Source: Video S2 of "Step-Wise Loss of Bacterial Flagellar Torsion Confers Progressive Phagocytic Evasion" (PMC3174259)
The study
The authors use swimming and non-swimming strains of Gram-negative bacteria, mainly Pseudomonas aeruginosa PA14, to test whether and how flagellar motility affects binding and uptake by phagocytes, without opsonins.

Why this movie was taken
It is one of a pair made with the same method and equalized bacterial concentrations; Video S1 uses wild-type PA14, this one the motABmotCD mutant. The mutant lacks both flagellar stator complexes: it assembles a flagellum but cannot swim. Mouse peritoneal macrophages adhering to the dish are seen in DIC (grey). The bacteria carry GFP (green, constitutive) and are seen by fluorescence. Single panel, swept-field confocal microscope, 60X. According to the methods, bacteria in buffered saline flow over the cells at 50 mL/h for 20 min (MOI about 10), followed by fresh medium for 10 min. Images every 5 s over 30 min, compressed for playback. No clock or scale bar is visible in the two frames supplied.

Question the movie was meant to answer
How do these non-swimming bacteria interact with macrophages under constant flow, and do they accumulate and stay on the cells?

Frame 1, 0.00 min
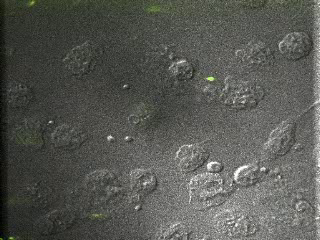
Peritoneal macrophages, the resident phagocytes of the abdominal cavity, have settled on the dish and face a stream of *Pseudomonas aeruginosa* with no antibody or complement to bridge the two. Uptake must therefore begin with direct contact: a bacterium reaches the macrophage surface, engages receptors firmly enough to resist drag, and only then can actin-driven membrane engulf it. Swimming could aid the first step by driving cells out of the streamlines toward the surface, or it could matter later, in adhesion or in triggering uptake. The motABmotCD mutant builds a flagellum but lacks the stators that turn it, so flow, diffusion and sedimentation must deliver it; what is being tested is whether such cells hold on.

The macrophages look intact and attached: many are flattened with granular, ruffled outlines, one extends a long thin process, and others are rounder, probably less spread. Bacteria are already arriving but few. One compact GFP signal lies in the gap between the small round macrophage and its ruffled neighbour, not clearly on either. The other signals, including one beside the lower-left macrophage, are faint or smeared, so they may be moving or simply out of focus. No macrophage carries a cluster of bacteria, so this is essentially an uncolonized baseline; a single frame cannot separate bound from passing cells.

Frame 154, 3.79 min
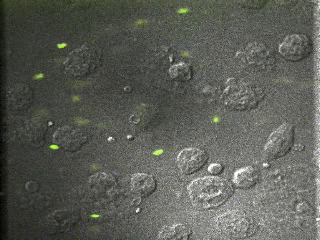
The stream is now delivering more mutant bacteria, but delivery is not becoming capture: nearly all the GFP-bearing cells occupy new positions from one view to the next, and none builds up on a macrophage. Even the compact bacterium that sat still in the gap beside the small round macrophage left within half a minute. Without stator-driven rotation, a bacterium carried near a phagocyte probably makes too few, too brief contacts to engage receptors before drag removes it, though weak adhesion would look the same. The longest contact so far is a bacterium at the lower edge of a spread macrophage near its neighbour, there since about 3 min and shifting by less than its own length in some 45 seconds; that is a pause, not yet proof of binding.

The smeared signal beside the lower-left macrophage is a held bacterium: it has kept its place throughout and grown sharper over the first two minutes, probably through a focus change. Whether the dish or a thin cell margin holds it is unclear.

The macrophages remain attached. The elongated one withdraws its long process, whose tip retreats toward the body from the first half minute until it is gone by about 2.4 min. So few bacteria had arrived that contact with them is an unlikely trigger. The ragged lower cell has a smoother outline, suggesting membrane remodelling, although focus could contribute.

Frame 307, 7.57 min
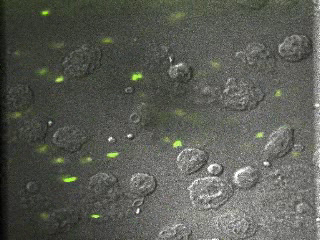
The flow keeps bringing non-swimming bacteria past the macrophages, but contact still does not mature into attachment. The bacterium that lay against the spread macrophage's edge is gone, so that meeting was transient; others came close to the same cell and were also lost within about a minute. More GFP-bearing cells are in view now, yet this reflects traffic, since none has accumulated on a phagocyte. One now lies just beside the upper margin of a rounded macrophage, too newly arrived to call bound.

The exception is the bacterium beside the lower-left macrophage, which has held its place against the drag. It lies outside the cell's clear outline, so it is probably stuck to the dish or a thin margin. The mutant can therefore adhere, perhaps through pili or other surface adhesins, but rarely does so here.

The macrophages stay attached, with no engulfment visible. The elongated one looks slightly shorter, probably from modest retraction. Whether motility aids delivery or receptor engagement remains unresolved.

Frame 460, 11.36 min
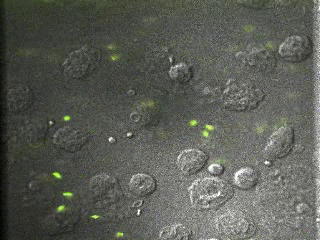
The non-swimming bacteria are still reaching the macrophages without being captured, so about eleven minutes of delivery has produced no build-up on any phagocyte, but some meetings now last longer. The bacterium beside the rounded macrophage's upper margin was lost. GFP signal then stayed at the edge of the small round macrophage with the short process from about 7.9 to 8.8 min, shifting along the rim before it blurred and went; others passed close under a large ruffled cell and were gone within about forty seconds. Such meetings show that flow can bring the mutant to within reach; what fails is probably conversion of contact into firm receptor engagement, although contacts above the cell cannot be excluded.

The most persistent visitor nears the lower-left macrophage at about 9.8 min and stays within roughly a body length of its upper margin from about 10.2 min, edging along it. Several others briefly gather just above the same cell at about 11.1 min. Its continued sliding argues against a firm bond.

The one long-held bacterium nearby remains in place, neither drawn inward nor joined by others, which favours passive adhesion beside the macrophage over the start of uptake. The macrophages keep their positions and outlines, with no visible phagocytic cup.

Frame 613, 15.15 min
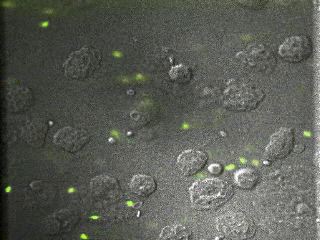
The non-swimming bacteria now linger longer beside some macrophages, but loosely. GFP signal has stayed in the crevice between the large ruffled macrophage and its upper neighbours since about 11.7 min. It first sits at a neighbour's edge, moves about a body length near 12.8 min, then keeps to within about half a body length at the ruffled cell's upper margin for over two minutes, the longest contact with a macrophage edge so far. From about 13.5 min others gather above the adjoining round macrophage, so several now lie along this cluster. A similar wandering signal has persisted below the round macrophage near the lower centre since about 13 min. Either the same cells are loosely held or newcomers replace them. Crowded macrophages are probably sheltering cells in slower fluid, with weak adhesion possibly helping, since firm receptor binding should stop the wandering.

Elsewhere loss continues. The bacterium at the lower-left macrophage's margin is gone by about 11.4 min, and another, or its successors, wanders within a body length or two above that cell until about 14 min before leaving too. The long-held one is still fixed beside the cell, and the macrophages form no visible cups.

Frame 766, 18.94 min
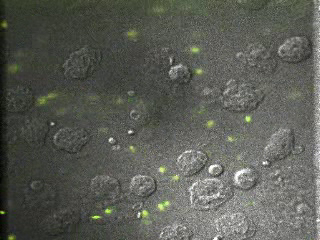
The macrophages fail to keep even the loosely lingering bacteria: those strung along the crowded cluster are gone by about 16 min, the crevice one fading where it sat from about 15.1 min, and only faint, brief signals touch the cluster later. Fading alone cannot tell lifting out of focus from slipping under a cell. Shelter there delayed bacteria without giving them a visible lasting hold.

The wandering signal below the lower-central round macrophage now looks more like one bacterium than a series of replacements. It moves away in steps, hops of roughly a body length separated by pauses of about half a minute to nearly two minutes, covering about three-quarters of a macrophage's width in under four minutes toward the long-held bacterium. That is far too slow for free transit, so it is probably being nudged along the dish by slow near-surface flow, with bonds that form and break.

A second bacterium has stayed put since about 17.1 min just outside the lower margin of the ruffled macrophage at upper right, turning slightly without leaving. Like the long-held one, it sits beside a phagocyte, not on it, so the dish could be its anchor. Another lies just off the small round macrophage, unproven as bound. No macrophage shows a visible cup or an accumulating cluster of bacteria.

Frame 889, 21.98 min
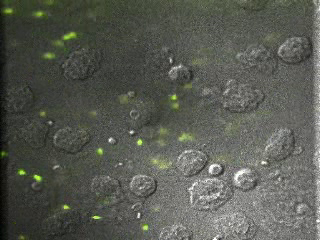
The macrophages still gain no bacterial load. By the protocol, bacteria should give way to fresh medium near 20 min, yet non-swimmers are still passing at 22 min in unchanged numbers, about twenty in view, probably residual cells clearing from the tubing, so the wash-off test has barely begun. New contacts remain fleeting: a bacterium at the bright round macrophage's upper margin at about 21 min is gone half a minute later.

The bacterium beneath the upper-right ruffled macrophage left by about 19.2 min, after two minutes in one place; whatever held it, the hold was short-lived.

The hopping bacterium pauses near the long-held one until about 20.5 min. It then dims almost in place beneath the spread macrophage next to the lower-central one, and is lost by about 21.4 min; the faint stain left there afterwards does not change and is probably a video afterimage. The bacterium may have lifted out of focus or been carried off, and dimming alone cannot show uptake.

Other signal hovers by the lower-left macrophage's upper margin, where a sharp bacterium now touches the cell's outline. Only the long-held bacterium beside that cell remains firmly fixed, and no macrophage forms a visible cup.

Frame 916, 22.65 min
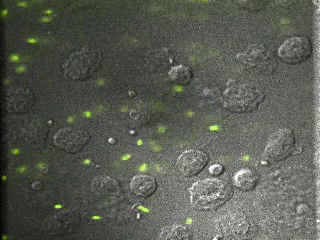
The stream around the macrophages appears to have slackened, probably around the changeover from bacteria to medium. Many GFP-bearing mutants can now be followed from view to view, shifting with the usual drift by only a fraction of a macrophage width or hardly at all. One near the lower-central round macrophage sharpens as it drifts, consistent with settling toward the dish. Weaker drag gives non-swimmers longer near phagocytes, so lingering here is poor evidence of receptor binding.

Signal has sat below the lower margin of the small round macrophage since about 21.3 min, edging about a body length along it; another bacterium slides slowly beneath the lower-central round macrophage without stopping. Both show proximity without a demonstrated hold. The bacterium that touched the lower-left macrophage's upper margin slides along and off it by about a body length, and stops at about 22.4 min. The long-held bacterium on the other side of that cell stays fixed, as does another on open dish between macrophages, so adhesion is not confined to phagocytes.

More bacteria are in view, but none clusters on a macrophage and no cup is visible; renewed flow would test these contacts.

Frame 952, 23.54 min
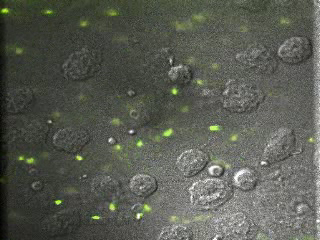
The macrophages still fail to turn the longer meetings allowed by slack flow into secure capture. A bacterium at the lower-central round macrophage's upper margin dims, drifts off and is lost by about 23.4 min. Below that cell, another pivots and shifts by about a body length without leaving, as a non-swimmer loosely tethered or nudged by residual currents would. One bacterium nearby even moves slightly against the prevailing drift, suggesting weak, uneven flow rather than steady washing.

The best candidate for adhesion stays just below the small round macrophage and hardly moves after about 22.9 min. It remains outside the cell outline, however, and bacteria on open dish are equally still, so receptor binding is not required. The bacterium about a body length off the lower-left macrophage's upper margin has also become fixed, a second hold beside a phagocyte but not on it.

From about 23.3 min a sharp bacterium moves below the spread macrophage next to the lower-central one, near where the hopping bacterium faded two minutes earlier. It could be the same cell lowered back into focus or a newcomer, so it settles nothing about that loss. No cup or cluster is visible.

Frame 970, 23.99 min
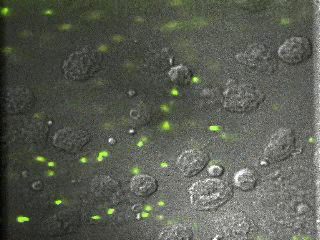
The stream around the macrophages now seems almost stalled and even reverses locally, so the non-swimmers gather near cells without necessarily gripping them. Below the lower-central round macrophage, one bacterium slips about a body length one way and then most of the way back, while another leaves the debris beside it. Such to-and-fro movement fits residual currents acting on loose or tethered bacteria; it needs no flagellar motor.

A second bacterium sharpens at the lower-right margin of the small round macrophage and stays about 15 seconds, while the earlier one still rests just below. Another sits at the upper margin of the lower-central macrophage, and two more now lie close together off the spread macrophage. Settling in slack fluid probably explains these arrivals, as bacteria on open dish, including the long-held one, are just as still. The small round macrophage is now the best place to test binding once flow resumes. No macrophage forms a visible cup.

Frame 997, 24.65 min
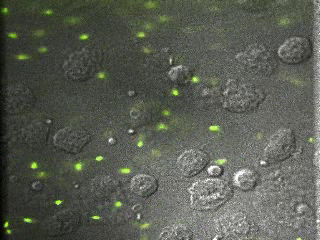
The non-swimmers now sort into a loose majority that is moved on and a few that stay put. By about 24.2 min, weak currents have cleared the bacterium from the lower-central macrophage's upper margin and the group beneath that cell, leaving only streaked signals there. Off the spread macrophage, several bacteria briefly gather and then disperse, which argues for shared drift rather than clumping or capture.

Both bacteria beside the small round macrophage stay fixed through this movement, the newer one now for almost a minute. They outlast most earlier meetings, so adhesion is more plausible, but bacteria on open dish, including the long-held one, are just as still, and so is the one a body length off the lower-left macrophage. Neither of the two is drawn inward.

The bacterium that appeared below the cell next to the lower-central macrophage now moves toward the lower-central one, about a body length in half a minute and against the usual drift. As it lacks stators, local backflow probably pushes it. A newcomer touches the upper-left macrophage's edge, too recently to judge, and no macrophage forms a visible cup. Full flow has not clearly resumed, so the decisive wash is still to come.

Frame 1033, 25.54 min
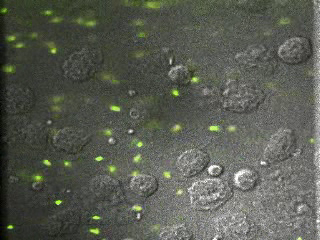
The two non-swimmers beside the small round macrophage keep their places while neighbours come and go, the newer for nearly two minutes and the older for well over two and a half. With the one just off the lower-left macrophage, fixed for three minutes, they are the strongest case for adhesion near a phagocyte, yet the long-held bacterium and others on open dish are just as fixed, and none of the three is drawn inward.

Elsewhere, contact stays loose. By about 25 min two bacteria meet under the spread macrophage, one touching its lower edge, then leave within about fifteen seconds and separate. The newcomer at the upper-left macrophage is briefly joined by another, but both sharp signals are gone by 25.5 min. The bacterium moving against the usual drift keeps going to just below the lower-central macrophage, some two to three body lengths within the last minute. Backflow probably carries it, though other non-flagellar surface movement cannot be excluded. A dim arrival now touches that cell's upper margin.

Many bacteria remain though medium should be flowing, so washing still looks weak. No macrophage forms a visible cup or gains a cluster.

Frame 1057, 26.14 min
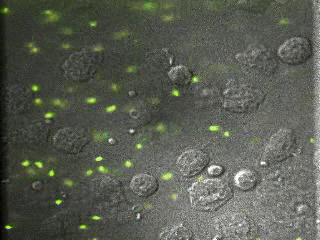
The non-swimming bacteria continue to exchange around the macrophages without building up on them. The two beside the small round macrophage still hold their places, the newer now for over two minutes and the older for about three, yet a third passing just above that cell at about 25.7 min is gone within half a minute. Two occupied sites therefore do not make the cell a general trap, and the long-held bacterium and several others on open dish remain equally fixed.

Contact elsewhere stays loose. The lower-central macrophage loses the dim arrival at its upper margin by 25.7 min, and the creeping bacterium below it soon shifts away and fades. In the gap beside the spread macrophage, sharp signal gives way to a dim, diffuse patch, probably from bacteria leaving focus; it lies outside the cell outline, so it is not evidence of uptake.

Many mutants still shift only slightly and in mixed directions, so washing remains weak. The macrophages form no visible cups.

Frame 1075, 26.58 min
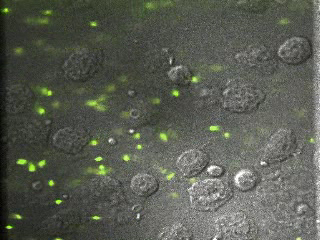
The weak currents around the macrophages still gather non-swimming bacteria and scatter them again, so proximity does not become capture. By about 26.4 min four GFP-bearing cells line up beside the macrophage at the left edge, but that grouping has broken up within about 15 seconds, leaving fewer sharp cells and a smear. Because the group forms and dissolves together, shared drift explains it better than receptor binding. Streaked signals in the nearby fluid likewise suggest continued movement.

A sharp bacterium now sits at the right margin of the spread macrophage, where the diffuse patch lay. If it is the same cell returning to focus, that supports the reading that the dimming was not uptake; a newcomer is equally possible.

The two bacteria beside the small round macrophage still have not moved, the newer after about two and a half minutes, but several on open dish are just as fixed. That favours adhesion needing no phagocyte. The macrophages form no visible cups.

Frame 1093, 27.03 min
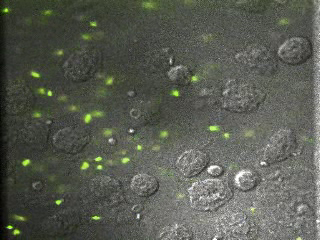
The macrophages lose another apparent contact to the drifting fluid. The bacterium at the spread macrophage's right margin is dim and slightly farther out by 26.8 min and gone from that edge by 27.0 min, so whether it was a returning or a new cell, it was not held. Dimming that comes with outward movement fits lifting off better than engulfment.

Other non-swimmers also keep changing partners. The remains of the group near the left-edge macrophage thin to one sharp cell, and a pair appears just above the spread macrophage. In the gap between the lower-central and large ruffled macrophages, one bacterium sharpens, then dims as it shifts toward the ruffled cell. Even where macrophages crowd together, nothing is retained.

The two beside the small round macrophage remain, now for about three and nearly four minutes, but the long-held bacterium and several on open dish are equally fixed. Non-specific adhesion therefore still suffices. The macrophages form no visible cups, and wash-off remains slow.

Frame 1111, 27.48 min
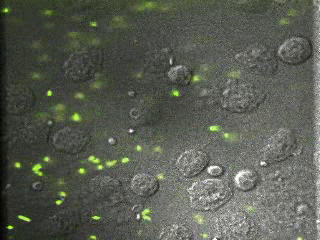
The non-swimming bacteria now come together with one another more than with macrophages. By about 27.25 min three GFP-bearing cells lie close together on open dish below the left side of the spread macrophage, and by 27.5 min they form a tighter group. Nearby, the loose row below that cell gains members. A second small group sharpens beside the debris under the lower-central macrophage, where only dim signals lay before. Sharpening along with crowding suggests settling in weak flow, with residual currents collecting cells; sticking to each other is possible, but earlier groups dispersed quickly.

One of the pair above the spread macrophage drifts along past that cell without stopping, and its companion is lost from view. A dim arrival stays at the lower-central macrophage's upper margin for about 15 seconds, too briefly to call bound.

The two bacteria beside the small round macrophage remain, one slightly softer in focus, as do several on open dish. The macrophages show no visible cup, so the growing local crowd reflects deposition, not capture.

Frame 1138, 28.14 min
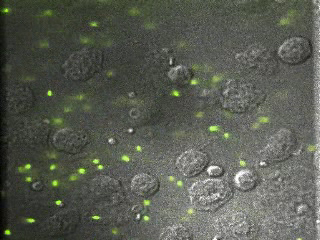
The residual currents pull apart the crowds they had just assembled, so the non-swimmers were grouped by drift rather than stuck to one another. The tight trio below the spread macrophage has become separate cells by about 27.9 min and scatters further by 28.1 min. The group by the debris thins too: one bacterium holds, while another moves up to just below the lower-central macrophage. A dim signal at that macrophage's upper margin gives way to cells drifting out into the gap, and the last of the pair above the spread macrophage smears away.

Beside the small round macrophage, only the older bacterium is still firmly fixed. The newer one softens and smears from about 27.7 min, and a distinct cell is back by 28.1 min about a body length off; loosely tethered or replaced, it no longer supports my case for stable adhesion there.

Several bacteria on open dish, including the long-held one, stay fixed. A newcomer at the bright round macrophage's upper margin is too recent to judge, and the macrophages form no visible cups.

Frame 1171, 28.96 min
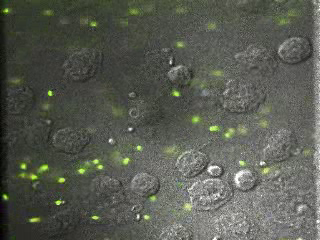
The slow currents gather non-swimming bacteria and then let them go again. Below the left side of the spread macrophage, scattered cells crowd together by 28.4 min and line up as a short chain by about 28.6 min. The chain tilts, then breaks into separate cells by 29.0 min. Turning as a unit hints at brief cell-to-cell contact, but its quick breakup fits drift better than stable aggregation. Just to its right, a triangle of three bacteria stays fixed on open dish.

The small round macrophage loses the bacterium at its lower-right margin by 28.4 min, leaving only diffuse signal, so that site was not a lasting hold. The older bacterium below it remains. The newcomer at the bright round macrophage's upper margin has now stayed about 50 seconds, a new candidate for adhesion, though it lies just outside the cell outline. Below the lower-central macrophage, one bacterium shifts about a body length and then pauses.

With many mutants still in view, wash-off remains incomplete. The macrophages form no visible cups and gain no cluster.

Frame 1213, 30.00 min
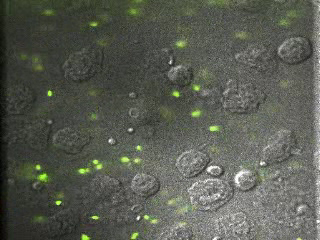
The macrophages reach the end of the recording without a bacterial load, and another candidate contact fails. The bacterium at the bright round macrophage's upper margin is gone by about 29.6 min, after roughly a minute and a half. One at the large ruffled macrophage's lower-left edge stays from about 28.7 until about 29.7 min, then gives way to diffuse signal outside the cell, more like release than uptake. The older bacterium beside the small round macrophage persists after seven minutes, and a newcomer sits nearby in open space. The one a body length off the lower-left macrophage's upper margin has held for seven and a half.

Below the spread macrophage, the trio stays fixed while others come and go, and a tight new clump persists for about 20 seconds. Some fifteen to eighteen bacteria now hold one place for a minute or more, but none of them lies within a macrophage's outline. With the long-held bacterium, they show that non-swimmers can settle and adhere without a phagocyte.

The mutant thus reaches macrophages yet rarely stays, with no visible cup. Lost motility probably impairs engagement as well as delivery, but only the wild-type comparison can test this; the wash remained weak and incomplete.

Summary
Without opsonins, a peritoneal macrophage must hold a bacterium through direct surface contact before actin can engulf it. The motABmotCD mutant cannot swim, so flow, settling and diffusion bring it to the cells. One bacterium beside the lower-left macrophage holds its place from 0 to 30 min, outside the cell outline. During delivery (0 to about 20 min), about ten to twenty signals are in view and nearly all move on. A few contacts at macrophage edges last one to two minutes. Bacteria linger loosely among crowded macrophages at about 12-16 min, then disappear, and one moves along the dish in hops at about 13-20.5 min.

From about 22 min the flow appears to slacken. Signals in view rise to about 45, probably by settling, and weak currents gather and scatter them. Two rest beside the small round macrophage: the newer is lost by 28.4 min, the older stays from 22.9 min to the end. Another stays just off the lower-left macrophage from 22.4 min. Fixed bacteria, mostly on open dish, increase from one or two before 22 min to about 15-18. No macrophage gains a cluster or shows a visible cup, and wash-off stays incomplete.

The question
Largely answered for retention. The non-swimmers reach macrophages, but do not accumulate on the cells. Macrophages cover roughly 18% of the field, yet at most about 4% of bacterial signals lie within their outlines at any stage, and none stays there for a minute. In the wild-type companion, Video S1, about 11-15% of signals lie over cells covering some 15% of its field, and about 15 bacteria at a time are held on macrophages near the end. The wild type is also more abundant (about 85-160 in view during delivery) and sticks to open dish, so swimming probably helps bacteria reach surfaces in general. In neutrophils, forcing contact by centrifugation restored the response to paralysed mutants [PMC5113990], which supports a delivery role.

The movie cannot separate poor delivery from poor receptor engagement, exclude bacteria above the focal plane, or test retention under strong washing. Dish attachment explains the fixed bacteria beside macrophages equally well.

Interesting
1. Some non-swimmers stick firmly to dish: one for 30 min, others from about 21-22 min onward. The fixed positions are clear, the mechanism is not. Pili, the paralysed flagellum or surface chemistry could contribute. Compare pilus and flagellin mutants, and coated or blocked dishes, under calibrated flow.

2. One bacterium hops about three-quarters of a macrophage's width in under four minutes (about 15-19 min), pausing between steps of roughly a body length. Another moves about a macrophage's width against the usual drift at about 24-26 min. Passive rolling or backflow is likely, but pilus-driven twitching, which needs no flagellar stators and in other work can run upstream [PMC6787227], is possible. Confidence is low. Track a pilA motABmotCD mutant alongside inert beads at higher frame rate.

3. The elongated macrophage withdraws its long process within the first 2.4 min, before many bacteria arrive, and several macrophages look smoother and more compact at 18.94 min than at 0.00 min. Shear or the change of medium could cause the retraction, with bacterial contact less likely. I am confident of the process loss, less of the rest because focus shifts. Image membrane and actin markers in three dimensions, with and without bacteria and flow.

